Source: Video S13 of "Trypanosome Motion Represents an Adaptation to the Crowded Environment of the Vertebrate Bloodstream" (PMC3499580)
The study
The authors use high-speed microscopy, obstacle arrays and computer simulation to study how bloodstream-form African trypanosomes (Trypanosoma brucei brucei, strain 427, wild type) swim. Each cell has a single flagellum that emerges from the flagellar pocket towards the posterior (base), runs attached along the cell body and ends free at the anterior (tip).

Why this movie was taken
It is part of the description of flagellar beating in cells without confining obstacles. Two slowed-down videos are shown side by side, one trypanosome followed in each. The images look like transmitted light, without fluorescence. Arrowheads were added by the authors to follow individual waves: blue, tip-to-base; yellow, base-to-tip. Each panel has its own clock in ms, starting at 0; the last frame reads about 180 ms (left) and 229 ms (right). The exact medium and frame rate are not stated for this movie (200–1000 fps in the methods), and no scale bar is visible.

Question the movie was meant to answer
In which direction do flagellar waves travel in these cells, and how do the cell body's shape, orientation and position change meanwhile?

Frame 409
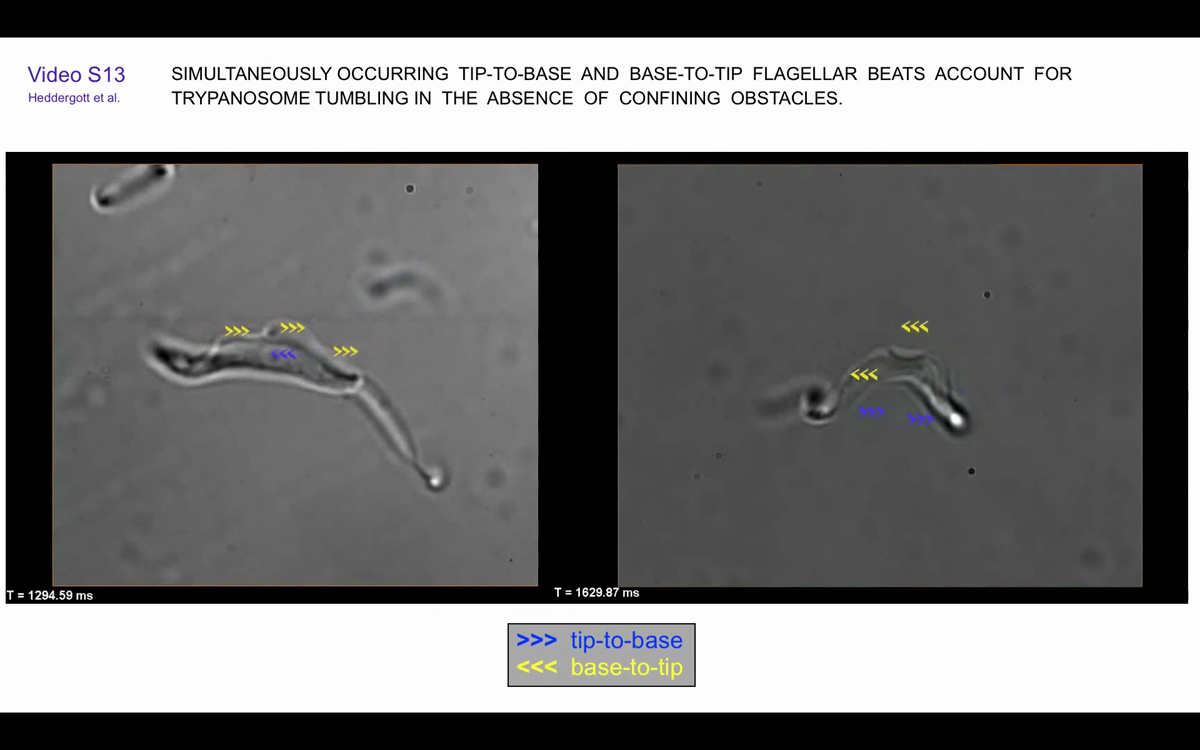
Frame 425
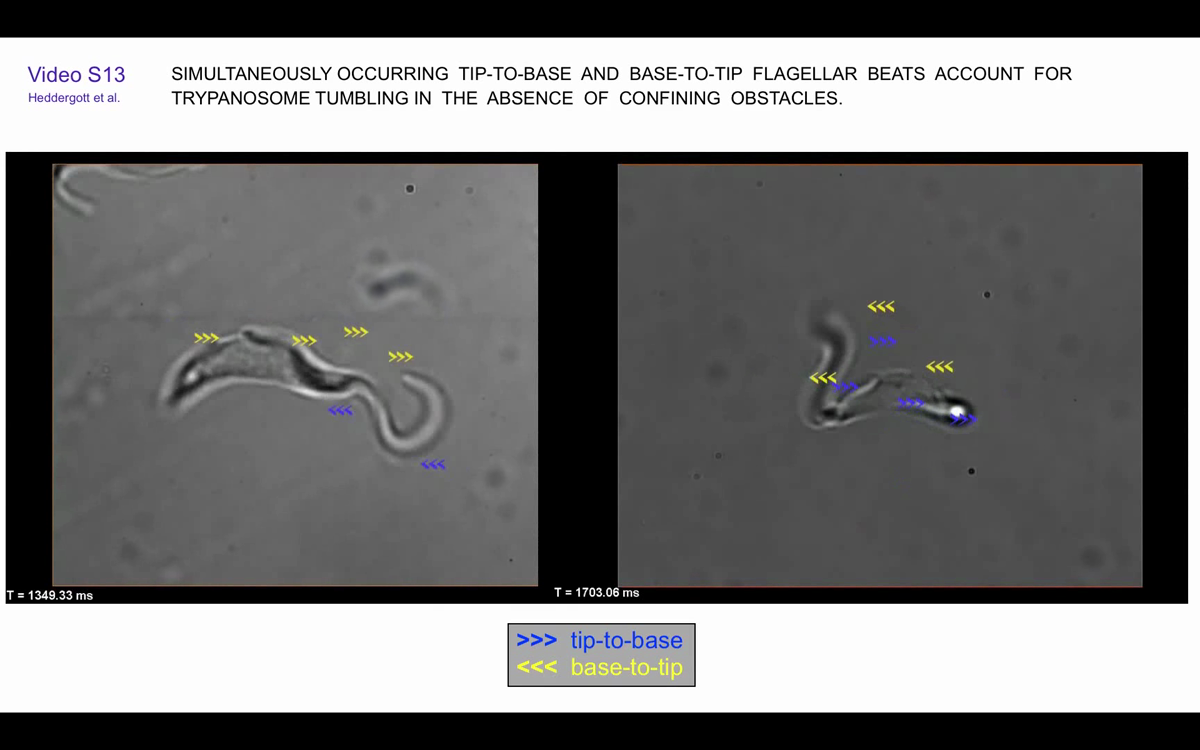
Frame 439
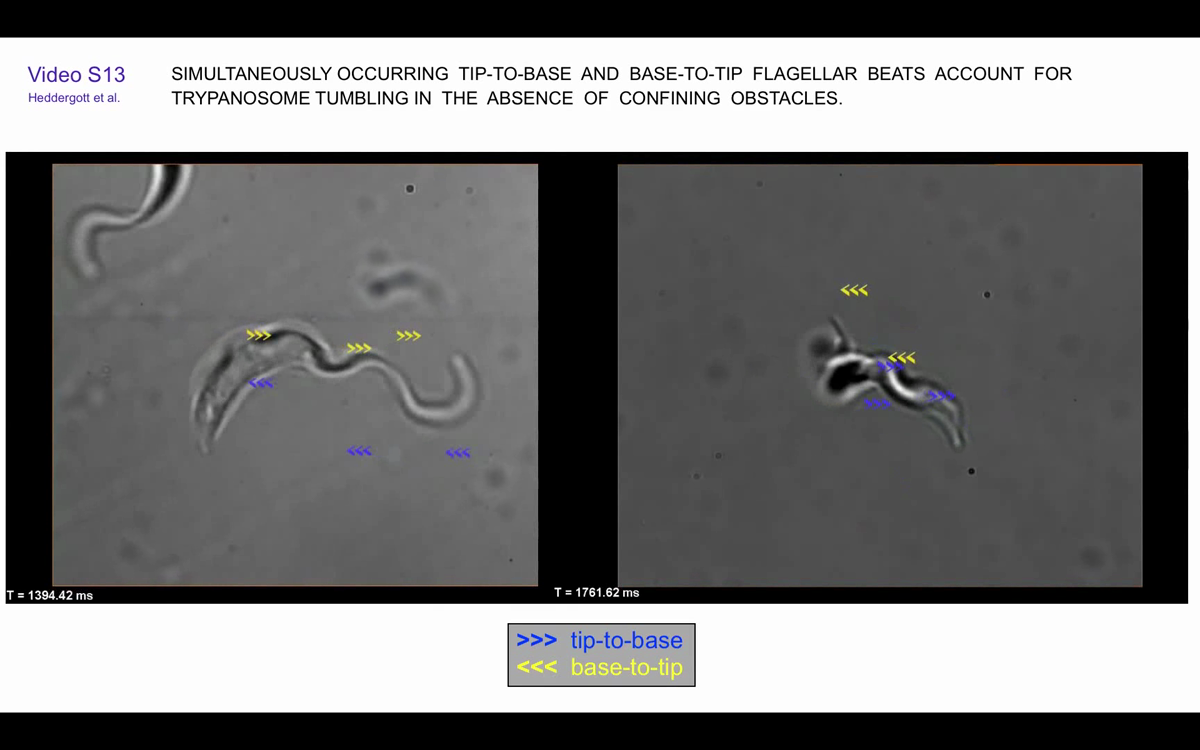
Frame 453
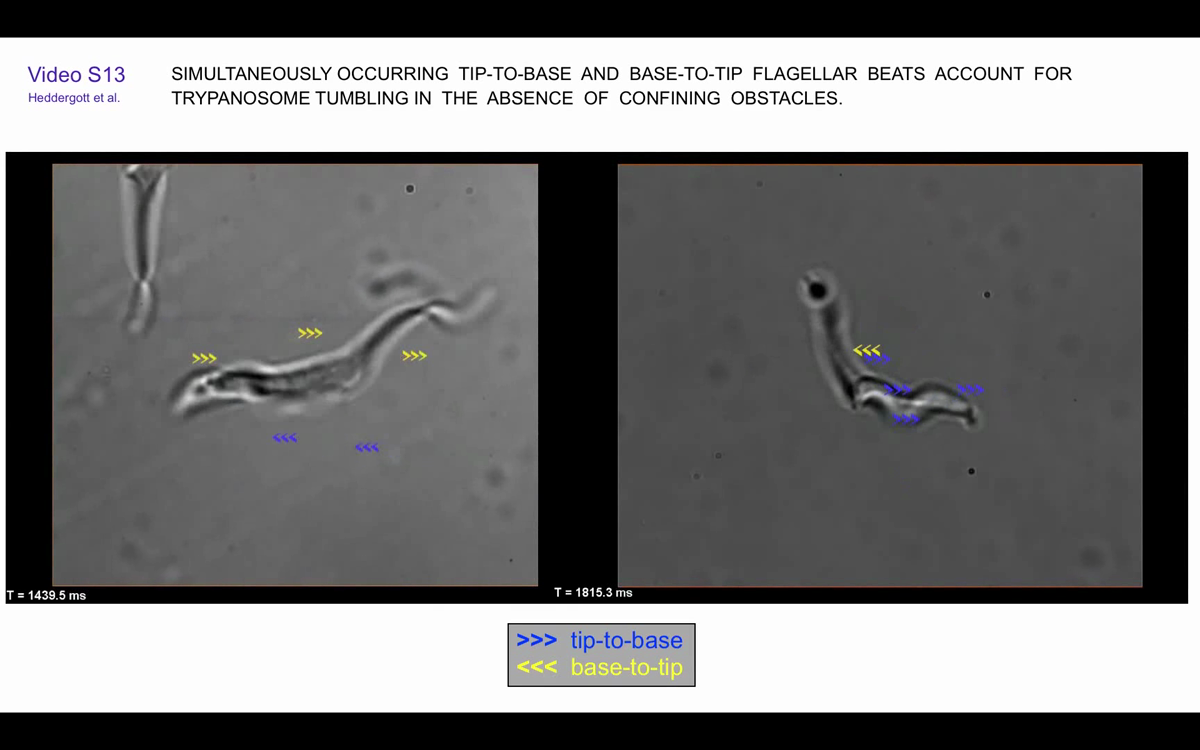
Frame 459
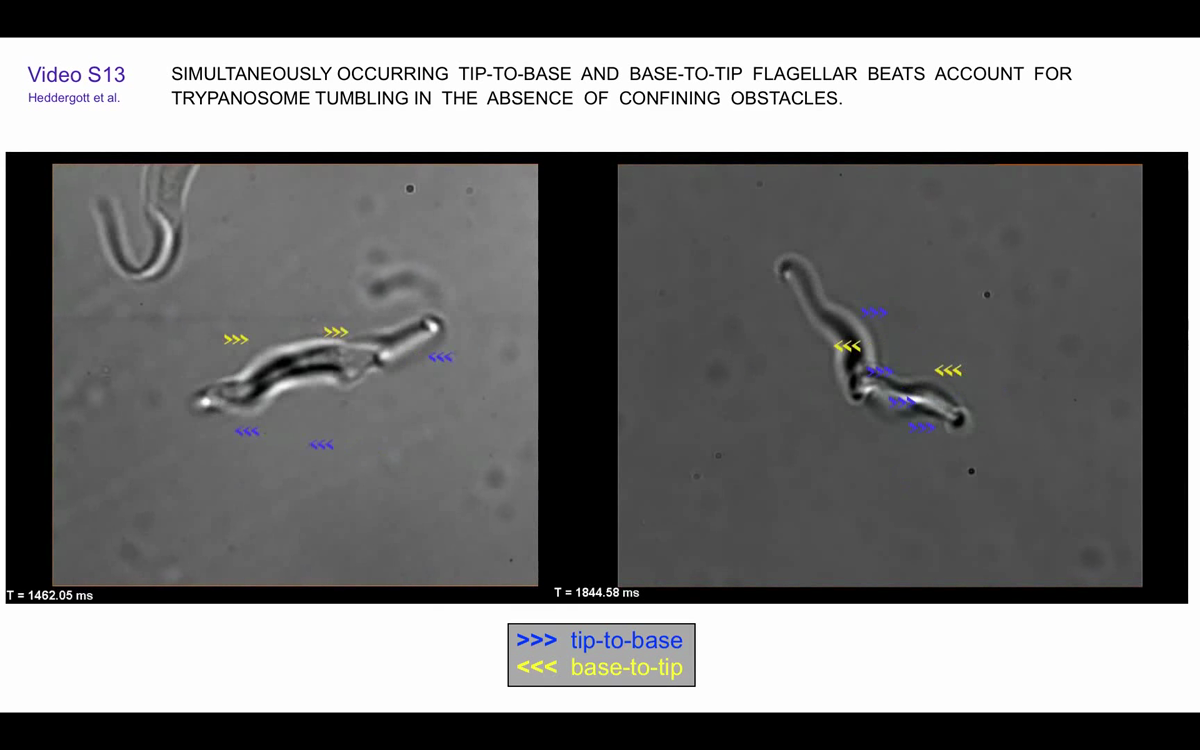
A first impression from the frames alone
Opposing wave trains look like two different kinds of wave: closely spaced base-to-tip ripples and larger, longer tip-to-base bends. Seen: at frame 409 three base-to-tip arrowheads sit about two thirds as far apart as the three in frame 1, when that wave type ran alone. The flagellum ripples at the body edge with little body bending. Tip-to-base markers in frames 425-439 are spaced wider, and the anterior makes large U-bends. A scalloped flagellar edge recurs at frame 545 over a nearly straight body. Inference: when both programs run, the basal wave may shift to a shorter wavelength and smaller amplitude. Different wavelength or bend plane could let the two trains overlap without destroying each other. The notes discuss speed, but not wavelength as a possible reason bends survive meeting.

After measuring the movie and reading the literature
Short edge ripples depend on viewing angle
The small, close ripples along this swimming trypanosome's edge are real, but in a cell driven by waves in only one direction similar ripples returned once per body rotation in 4 of 4 rotations, so they most likely reflect how the cell has rolled, not a special short wave made when opposing waves meet.

What cannot be tested comes first: neither the true wavelength along the flagellum nor the roll angle of this cell can be measured from a single-plane movie. The cause below is inferred.

The first reader saw that, while opposing waves run in the left trypanosome, base-to-tip waves look like small, close ripples on the thick body and tip-to-base bends look large and long, and proposed a shift to a shorter basal wave.

The picture is real. In three episodes of this one cell (frames 393-415, 541-551, 563-569) the flagellum makes a scalloped border along a nearly straight body. Yellow markers are 57 px apart there against 86 px at the start.

The contrast fails on wider measurement. Before any tip-to-base wave is marked, one yellow pair is already 55-59 px apart and closes to about 42 px by frame 49; later, in mixed beating, medians widen to 102 and 136 px. Markers are poor rulers: at frame 57 two project to nearly the same point, and at 405-413 they advance while the notches stay or drift back. Among three cells, base-to-tip markers are closer in one (left: 86 vs 114 px) and wider in two (right: 85 vs 61; S12: 97 vs 60).

The strongest evidence is Video S8, a persistent forward swimmer. The same scalloped edge returned once per labelled rotation, in 4 of 4 rotations, around beats 2-3 (frames about 32-48, 166-178, 292-304, 436-451), and was replaced by sinuous or smooth outlines at other phases. The paper's Fig 4A shows such an edge at beat 3, assigned 120 degrees of rotation. In this cell, at least, the look follows roll phase and needs no opposing train.

The simplest account is therefore geometry plus damping: a flagellum wrapped half a turn around a rolling body, seen along the edge at some roll angles, with its wave damped by the body and its visible amplitude dependent on roll. Later work found posterior amplitude about one third of anterior in forward swimmers.

Against this reading: mixed-period notches (45-50 px, by eye) are still a little closer than base-to-tip-only crests (54-74 px); only one forward cell was checked; and notches at 405-413 are nearly stationary, which a brief superposition pattern could also give. A modest wavelength change is not excluded. Nothing here favours it, and the finding is best treated as a viewing and annotation effect.

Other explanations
1. Basal wave truly shifts to shorter wavelength and amplitude in mixed beating (first reader): about 5%. For: 57 vs 86 px markers at selected frames; 45-50 px notches vs 54-74 px crests. Against: close yellow pairs in base-to-tip-only frames and wider pairs in later mixed frames; same look in S8, 4 of 4 rotations.

2. Base-to-tip waves intrinsically shorter than tip-to-base: about 3%. For: left S13 cell, whole clip, yellow 86 vs blue 114 px. Against, 2 of 3 cells: S12 yellow 97 px (frames 281-380) vs blue 60 px (1-64); right S13 yellow 85 vs blue 61 px. The paper reports base-to-tip beats as often higher in amplitude.

3. Brief superposition pattern of the two trains: about 5%. For: notches at 405-413 nearly stationary or slightly backward. Against: 1 episode, 4-5 distinct frames, by eye, cell rolling; a slow notch also occurs in forward-swimming S8.

4. Duplicate or spliced frames: 35 near-identical sampled pairs exist, but they cannot create spatial spacing.

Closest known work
Nearest: PMC3499580 (source, opened): roll of 60 degrees per beat, roll-dependent visible amplitude, damping by the body, superimposed waves. What is left over: only that marker spacing in S13 should not be read as wavelength, a caution rather than a discovery.

PMC12136433 (opened): posterior wave amplitude about one third of anterior in forward-swimming T. brucei; wavelength 8.6 +/- 0.5 um; a non-uniform actuation wavelength fits the shape. Differs: no mixed beating.

PMC6737910 (opened): 3D imaging of tumbling procyclic cells; in 75% (n=28) the proximal flagellum is locked and reversed waves start mid-flagellum. Differs: life stage, no wavelength comparison.

PMC4752354 (opened): cell shape as a product of wavelength, amplitude, chirality of attachment and body stiffness.

PMC7595685 (abstract only): symmetric tip-to-base and asymmetric base-to-tip beats in Leishmania.

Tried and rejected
Automatic crest detection on silhouettes: usable in base-to-tip-only frames, unreliable at 405-415 where markers overlap the edge. Body-frame strips replaced it; axis fit fails at frame 443 and is skewed at 435-441. 2D space-time Fourier analysis was not attempted because the flagellum leaves the focal plane, so a 2D centreline would inherit the roll problem. S11 magnification too low. Marker spacing was also computed against my reading (left cell, whole clip: blue wider than yellow) and is reported.

